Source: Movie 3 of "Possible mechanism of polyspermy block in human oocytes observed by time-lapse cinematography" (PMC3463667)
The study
The authors film donated human oocytes during in vitro fertilization and examine how sperm behave in the zona pellucida (the coat around the oocyte), with the prevention of polyspermy (entry of more than one sperm) in mind. Cumulus cells were gently removed 1 h after insemination, before filming.

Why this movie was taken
It is one of three recordings with two sperm within the zona pellucida in the same field. Single panel, Nomarski differential interference contrast, no fluorescent marker. Printed labels and circles mark the "leading sperm" (blue) and "following sperm" (red); these are the authors' annotations. Images were taken every 10 s; the printed clock runs from 10 s to 33 min 20 s, counted from the start of imaging rather than insemination. Some file frames are repeats. No scale bar is given.

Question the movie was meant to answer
How does the position of each marked sperm change over time relative to the zona pellucida and the oocyte membrane, and is there any relation between the two?

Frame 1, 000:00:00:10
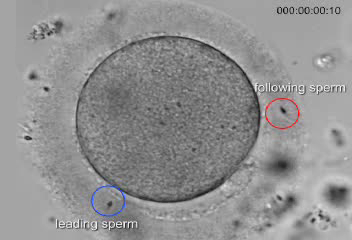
The system is a human egg caught between sperm binding and fusion. The oocyte sits inside its zona pellucida, a glycoprotein matrix that sperm must bind and penetrate. From other work, a sperm crosses using flagellar thrust, probably helped by acrosomal enzymes, enters the perivitelline space and fuses with the oolemma through IZUMO1 on the sperm and JUNO on the egg. Fusion triggers calcium oscillations and cortical granule exocytosis; ovastacin released from the granules cleaves ZP2, making the zona refractory to sperm. That hardening is usually thought to take minutes or longer, so a second sperm already inside the coat is a real polyspermy risk. The movie asks whether its progress changes with that of the first.

At the start, both marked sperm appear to be within the zona, on well-separated sides of the egg, and neither has reached the oolemma. The leading sperm's head lies in the deeper part of the coat, somewhat closer to the membrane; the following sperm's head is about midway through. The oocyte has a smooth outline and evenly granular cytoplasm with no pronuclei. The pale, granular body beside its flattened flank is probably the first polar body, which would fit metaphase II arrest, though the frame cannot show whether the egg is already activated. Other sperm and cell debris lie around the coat.

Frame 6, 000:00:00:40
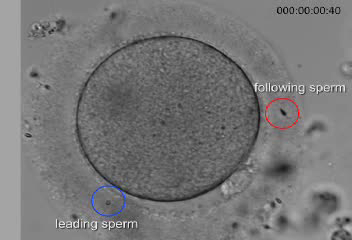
Neither sperm makes clear headway through the zona in these 30 s, and fusion has not begun: clear space still separates both heads from the oolemma. The following sperm's head holds its depth and oblique angle to the membrane, with shifts no larger than the frame-to-frame jitter. The leading sperm's head moves inward by a barely measurable amount, but turns from a dark, solid profile into a small, pale-centred ring. That could be the flattened head rolling as the flagellum drives it, as sperm in a zona often do; a focus shift is at least as likely, because the polar body and the inner zona texture change contrast too.

Loose material outside drifts while both heads stay with the egg, which supports their being held in the matrix. The pause is unsurprising, since human sperm generally need minutes to cross the zona. The oocyte's outline and cytoplasm are unchanged, giving no visible sign of activation.

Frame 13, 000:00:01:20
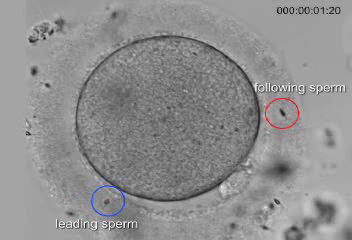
Both sperm remain held in the zona, and neither gains measurable depth over these 40 s. The leading sperm's head shifts slightly along the coat rather than toward the oolemma, by little more than the jitter. Its ring-like profile fades and then returns darker while the egg's outline stays sharp. This keeps head rolling or tilting in play, though a small change in the head's height within the focal plane would look the same. The following sperm keeps its depth and oblique, narrow profile, with no sustained turn.

Lack of advance need not mean lack of thrust. Human flagella beat several times a second, so images 10 s apart cannot show whether the tails are driving against the matrix or idle. With the leading sperm still short of the membrane, the following sperm's stillness cannot yet be attributed to a block triggered by that sperm's fusion; the zona's ordinary resistance is a sufficient explanation. The oocyte shows no visible response.

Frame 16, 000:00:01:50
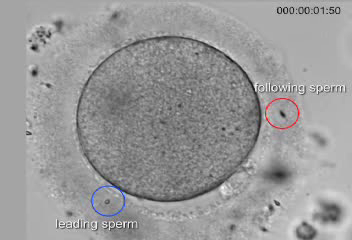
Both sperm stay held in the zona, and neither gains depth in these 30 s. The following sperm's head shifts slightly and returns, while the whole egg moves by a similar few pixels, so the small change in its gap to the oolemma is not evidence of penetration. Its head keeps the same slender, oblique profile.

The leading sperm's head again shows a small ring with a pale centre. A loose clump outside the coat changes contrast over the same interval, which modestly favours a focus change over head rolling. The two profiles probably reflect orientation: a flattened human sperm head looks slender edge-on, whereas the leading head may be tilted out of the image plane. If so, some of its thrust, and any progress, could run along the viewing axis and be missed here.

Clear space still separates both heads from the oolemma, and the oocyte shows no visible sign of activation, so there is still no event to link the two sperm.

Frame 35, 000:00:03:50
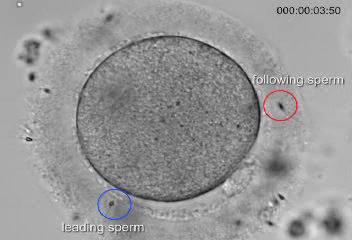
The whole egg rocks, carrying both sperm in its coat, and the following sperm probably also begins to slide through the coat. Over these 2 min the two heads, on different sides of the egg, move around its circumference in the same rotational sense, partly reverse, then swing forward again, for a net turn of about 3°. Other sperm on or in the zona and dark granules in the cytoplasm shift with them, so zona and oocyte turn together.

The leading sperm turns just as far as the coat. The following sperm's head goes about 1.5° farther than other coat-held sperm, head-first along the slant of its long axis, while its gap to the oolemma stays about the same. That is small, and a slight tilt of the egg could contribute, but it would fit a sperm cutting an oblique track through the zona. Neither head measurably closes its gap.

Attached sperm probably supply some of the torque for the rocking; beating sperm rotate eggs in other recordings. The reversals would fit changing net thrust, and loose clumps outside do not share the turn, though fluid currents remain possible. The leading sperm's earlier small shift along the coat may have been egg rotation rather than its own movement.

The oocyte shows no visible sign of fusion or activation.

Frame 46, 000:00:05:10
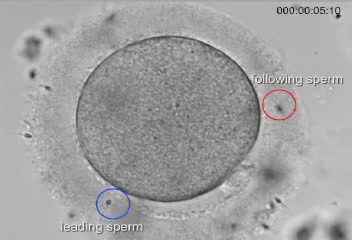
The egg keeps rocking with both sperm carried in its coat, and neither makes convincing progress toward the oolemma. Until about 4:30 the two heads and the other zona-attached sperm move slightly around the egg in one sense. By 5:10 they have swung back past their starting positions, for a net turn of only 1-2°. A reversal shared by sperm on several sides of the egg fits a changing balance of torque from beating sperm, though fluid flow could still contribute.

The leading sperm stays at the same depth. The following sperm's gap looks slightly narrower at the end, but its head has blurred, so this is not secure evidence of penetration. At 4:50 the leading head becomes a pale ring just as a sperm elsewhere in the coat turns pale-centred and the polar body sharpens. This weakens the earlier head-rolling idea and favours a change in focus or egg height.

The oocyte shows no visible sign of fusion or activation.

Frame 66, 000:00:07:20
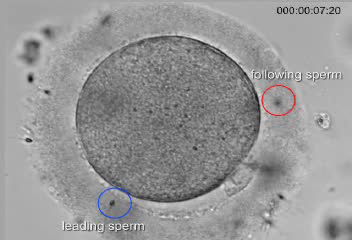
The following sperm now appears to advance inward while the egg turns and carries both sperm with it. The two heads and other zona-attached sperm move about 2-3° around the egg, opposite to the swing just before: one step by about 5:30, a near-pause, then more after 6:30. This stop-start rocking still fits shifting net thrust from attached sperm, with fluid flow not excluded. The clump beside the coat, next to the sperm-bearing side away from the following sperm, moves too, so it is probably tethered; the earlier remark that outside clumps do not share the turn applies only to the drifting ones.

The following sperm regains its slender profile by 5:30, and with that profile its gap at 5:30-6:20 is still about a tenth smaller than at 4:30. The narrowing first seen at 5:10 was therefore probably real penetration. The head also gains another degree or so around the egg relative to other coat-held sperm, so it moves obliquely, head-first. After 6:30 it fades to a soft spot while the polar body sharpens and different cytoplasmic granules come into view, so the egg has probably also tilted or changed height, and depth is less certain from then on.

The leading sperm's gap is only slightly smaller and stays clear. Neither sperm has visibly fused, so nothing yet connects their progress.

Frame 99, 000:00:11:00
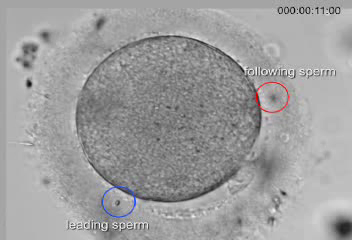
Both sperm now move deeper through the zona, the leading one most convincingly. Its head stays in focus as a small ring while its gap to the oolemma narrows by about a fifth, with most of the gain between 7:30 and 9:30, and clear space still remains. Coat-held sperm elsewhere keep their distance from the egg much better, so this is probably true penetration rather than the egg changing outline.

The following sperm's gap narrows by about a seventh, mainly around 8:30-9:00, and stays reduced through 11:00. Its head also softens to a smudge, a sperm head on the opposite side of the coat fades, and the granules in view change. The egg has therefore probably tilted, and a head carried out of the focal plane would appear somewhat closer through projection. It keeps gaining on the turning coat by another degree or more, which continues its slanted course.

The egg itself turns a further 2° or so. The two marked heads, other zona-attached sperm and the clump beside the coat all shift in the same rotational sense. A loose debris particle skirts the coat past the following sperm in that sense too, so local fluid flow is a more serious contributor, alongside sperm thrust.

Both sperm advance while neither has touched the membrane. Fusion has not visibly occurred, and the oocyte shows no visible activation.

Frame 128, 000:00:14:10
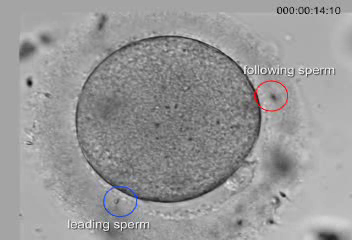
The leading sperm keeps creeping inward while the egg mainly rolls out of the plane, carrying its coat and sperm with little net in-plane turning. Two blurred shadows, one over the cytoplasm and one beside the polar body, drift the same way across the egg, as objects on one face of a rolling coat would. Over the same minutes the sperm opposite the following sperm change profile. Beside the polar body, a sperm on the outer coat shows its tail pointing away from the egg, a head-first attachment that could transmit thrust, though beating cannot be seen.

The leading sperm's gap narrows by about another eighth, at a pace slower than before 9:30, and its head fades to a pale ring. The roll could account for part of that, but the trend is gradual and continues the earlier one, which fits slow penetration of a resistant matrix.

The following sperm's head gradually regains a dark, slender profile, so its earlier softening was probably defocus. Its gap stays close to the reduced value despite the sharper head, so the earlier approach was largely real. For now it shifts around the egg, by about a degree more than the coat, rather than inward.

Neither sperm has visibly fused. The sharper folds around the polar body probably reflect the roll, and are not evidence of activation or second polar body extrusion.

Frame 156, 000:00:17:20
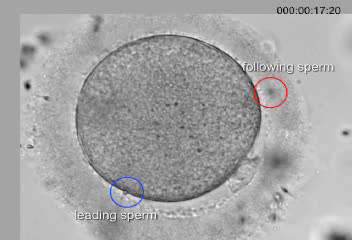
The leading sperm breaks through: its head crosses the remaining gap and reaches the oolemma between 16:50 and 17:00, within one 10 s interval. Until 16:50 it only creeps inward, turning dark and solid, with a gap of roughly 6% of the oocyte's diameter left. At 17:00 it is a small ring on the oocyte's edge, and it is still there at 17:20. The egg hardly turns during that interval, so rotation does not explain the loss of the gap. A move at least fifty times faster than the preceding creep fits a head leaving resistant zona for the fluid perivitelline space, probably driven by its flagellum. Contact is in projection, so JUNO-IZUMO1 binding is possible, but fusion is not shown.

The following sperm's head is sharp at 15:50, with a gap about a quarter smaller than at the start of the movie, and a smudge by 16:20, as the polar body's folds sharpen and different granules appear. Its gap then looks narrower by another tenth or so, which could be a further step inward or the effect of egg tilt or refocus. This change precedes the leading sperm's arrival and cannot be a response to it. It does show that the following sperm had not clearly stopped before contact. The oocyte shows no visible activation, and any effect on the following sperm can only be looked for from here on.

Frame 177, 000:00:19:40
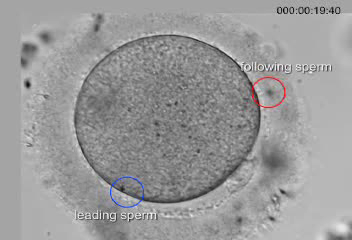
The leading sperm moves from contact with the oolemma to apparently being taken into the egg's surface, the best candidate so far for fusion. Its head is a small ring against the outside of the membrane until about 17:40, merges with the egg's outline by about 18:00-18:30, and from 18:50 is a dark spot on or just inside that edge. It stays there through 19:40, and the egg's slight drift does not explain its inward step. Binding through JUNO and IZUMO1, then membrane merger and cortical uptake of the head, would fit. A head lying over or under the curved oolemma would look similar, so fusion is not proven.

The following sperm's approach now stops or nearly stops. Over the previous 17 min its gap had closed by almost 40% and its head had slid about 7° around the egg relative to the coat. In these 2 min the gap changes by only a few per cent and the slide by about half a degree. The timing fits a block set off by the leading sperm's contact, but one coincidence does not show cause, and the soft, defocused head could hide movement along the viewing axis. In mouse eggs the zona becomes impenetrable only over tens of minutes after fertilization (PMC12894720), so a zona block this prompt would have to act faster in human eggs. Cortical granule release would not be resolved here, and the oocyte shows no other visible response.

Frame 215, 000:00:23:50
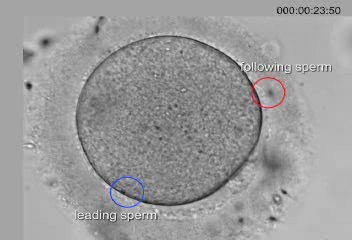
The leading sperm now stays put at the egg surface, which fits stable attachment or early incorporation. Its head remains a dark spot on or just inside the oolemma until about 21:00, then becomes smaller and fainter, and by 23:50 sits on the edge itself. It moves down slightly with the nearby cytoplasmic granules and does not detach. Progressive sinking into the cytoplasm is not visible, so fusion is still unproven. The fading could come from head uptake and loosening of its chromatin, but the thicker, softer oocyte outline makes a focus change simpler.

The following sperm stays in the zona, its gap within a few per cent of where it stood just after the leading sperm's arrival. It had been closing on the egg before that arrival, so this is now several minutes of arrest rather than a continuation of an old stall. A coat that has become refractory would fit. So would a change in this sperm's own motility or local resistance, which the frames cannot exclude because its tail is not seen beating.

The egg has almost stopped turning, as granules and zona sperm shift little. Weaker sperm thrust is possible, though similar pauses came before. The oocyte flank by the polar body looks flatter, but tilt or focus could produce this, so it is not evidence of activation.

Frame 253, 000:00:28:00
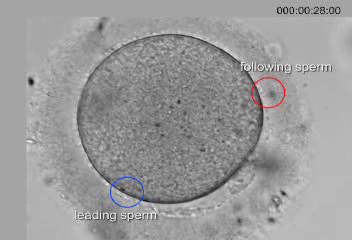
The egg is nearly still, with the leading sperm held at its surface and no measurable advance by the following sperm. The leading head is again a dark spot on or just inside the oolemma by 24:30 and stays there through 28:00. Its fading by 23:50 was therefore probably mostly defocus, not chromatin loosening. Eleven minutes of stable contact would fit binding or fusion, but the head does not visibly sink into the cytoplasm, and no second polar body or pronucleus appears.

The following sperm's soft head moves only with the egg's drift, so its arrest since about the time of contact holds. On the opposite side of the coat another sperm comes back into clear focus by 24:30, head toward the egg and tail outward. It has been in view on and off since the start and has hardly changed depth over the movie. Because it made little progress even before the leading sperm's arrival, its stillness now is no test of zona hardening. Only the following sperm shows a change from advance to arrest, and lost motility could still produce that.

Loose clumps drift away while the egg hardly turns, so flow alone explains the earlier rocking less well; weaker sperm thrust is a plausible guess.

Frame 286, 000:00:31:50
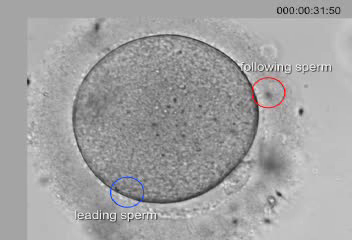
The two sperm keep their separate states: the leading one is held at the egg surface, and the following one is arrested in the coat. The whole egg drifts sideways, and the leading head, a dark spot on or just inside the oolemma, moves almost entirely with it without sinking or detaching. The spot becomes smaller and fainter after about 30:30. Its earlier fading largely reversed, so a focus change is again likely, though gradual uptake or loosening of the head would also fit. That is nearly 15 min since first contact, long enough for fusion, but pronuclei form hours after fusion in human eggs, so their absence here says nothing.

The following sperm's gap is unchanged once drift is allowed for. Its arrest has therefore lasted as long as the leading sperm's contact with the egg, but what keeps it there is not visible.

Near the following sperm, a smudge at the coat's outer margin first slides one way along it, then sharpens into a dark body, slides back by 31:10 and swings round by about a right angle by 31:50. Coat texture beside it hardly moves, so a roll of the egg does not explain this. An attached sperm moving on the coat's surface or a tethered particle is likelier. It does not show a third penetration.

The flank by the polar body looks rounder, so its earlier flattening was probably a matter of viewing angle or focus.

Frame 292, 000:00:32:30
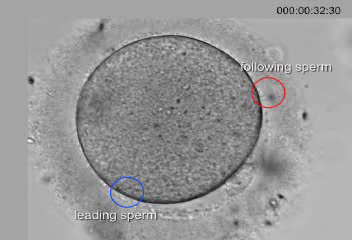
The egg resumes a slight turn, carrying both sperm with it, and neither sperm measurably changes its position relative to the membrane. On top of a sideways drift, zona-attached sperm on opposite sides of the coat shift in one rotational sense by about 1°, and cytoplasmic granules shift with them. The torque acting on the egg had therefore not gone for good, which weakens my guess that the recent quiet reflected failing sperm thrust. Renewed beating by attached sperm or fluid flow could each supply it.

The leading sperm's head stays on or just inside the oolemma, and its small shift is what the turning egg would produce. This fits firm attachment, though still not proof of fusion. The following sperm's soft head keeps its gap, so the arrest that began around the leading sperm's contact persists, with a zona block and lost motility still not told apart.

The dark body beyond the following sperm now moves with the coat, making an attached sperm or tethered particle likelier than loose debris.

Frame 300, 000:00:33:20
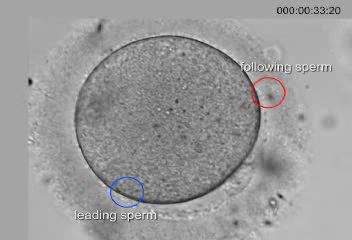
The recording ends with the leading sperm held at the egg surface and the following sperm arrested in the coat. The egg drifts slightly with its granules and zona sperm, and the following head moves with it, keeping its gap. The leading head's dark spot, already weaker than a few minutes before, fades further in the last 10-20 s; an earlier fading around 23:50 largely reversed, so this is not evidence of uptake.

The dark body beyond the following sperm blurs abruptly between 32:50 and 33:00, while other attached sperm stay sharp. A whole-egg roll explains this poorly; a sperm or tethered particle shifting locally in depth or orientation is likelier.

Across the movie, the leading sperm crept inward for 17 min, reached the oolemma at 17:00, and then stayed; fusion is plausible but unproven. The following sperm also advanced on a slanted course for about 17 min, closing some 40% of its gap, and made almost no further approach in the 16 min after that contact. The order fits a block triggered by the leading sperm. The recording does not show the cause, since the following head was out of focus from shortly before contact and neither fusion nor cortical granule release is visible.

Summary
A human oocyte sits in its zona pellucida, a glycoprotein coat that sperm must cross before fusing with the oolemma. At 0:10 both marked sperm are inside the coat, short of that membrane. By 14:10 both heads have crept inward, the leading sperm closing about 40% of its gap and the following sperm about 30%, while other coat sperm change their distance from the oocyte by less than a tenth. The leading sperm then crosses the remaining gap between 16:50 and 17:00, within one 10 s interval. It merges with the oocyte's outline by about 18:00-18:30 and stays there to 33:20. Membrane fusion is plausible but unproven.

The following sperm is almost 40% closer than at the start by about 17:00. Its approach then stops or nearly stops, with a change of only a few per cent of the starting gap in the last 13 min. The egg and coat rock by a few degrees and tilt throughout. Neither a second polar body nor pronuclei appear, and this recording would end before pronuclei are expected.

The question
The movie answers the position question well and the relation question partly. The leading sperm moves from inner zona (0:10, 16:50) to the oolemma (17:00), then stays at the egg surface (18:50, 33:20). The following sperm advances while the leading one is still in the coat, and its movement relative to the coat levels off between about 17 and 21 min, around or soon after that contact. Its approach did not end long before it, as a reading of closely spaced frames might suggest. This order matches what the authors report for their first recording, where the following sperm stopped once the leading one attached. It fits a block triggered by the leading sperm. However, the following head went out of focus shortly before contact, so its stopping time is uncertain by a few minutes and movement along the viewing axis could be missed. Fusion and cortical granule release are not visible, so cause is not shown. A motility loss is also possible here, although the authors report in another recording that a halted following sperm kept beating its tail.

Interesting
The following sperm travels obliquely. By about 20 min it has slid some 7-8° around the egg relative to other coat sperm, head-first along its head's long axis, while moving inward less than half its gap. It probably cuts a slanted track, which lengthens its path. Moderate to good confidence, because the slide also appears when the head is in focus, though tilt contributes; three-dimensional tracking against beads fixed to the zona would test it.

The leading sperm creeps for many minutes, then crosses the last gap within 10 s, at least fifty times faster. It probably left resistant matrix for perivitelline fluid. Good confidence in the speed and moderate in the cause; high-speed imaging of its flagellum with a labelled inner zona edge would separate lower resistance from stronger beating.

The arrest looks early for a classical zona block. In mouse eggs zona penetration declines with a time constant of about 48 min after fertilization (PMC12894720), whereas here the change comes within minutes of contact. Either a faster human mechanism acts, or the coincidence has another cause. Calcium imaging to time activation, with many such sperm pairs, would decide.

The egg's rocking is quieter after about 18 min, with slow turning and a small renewed step near 32 min. Changing thrust from attached sperm could drive it, perhaps including loss of the leading sperm's thrust. Low confidence, since flow remains possible; tracer beads and eggs carrying immobilized sperm would discriminate.

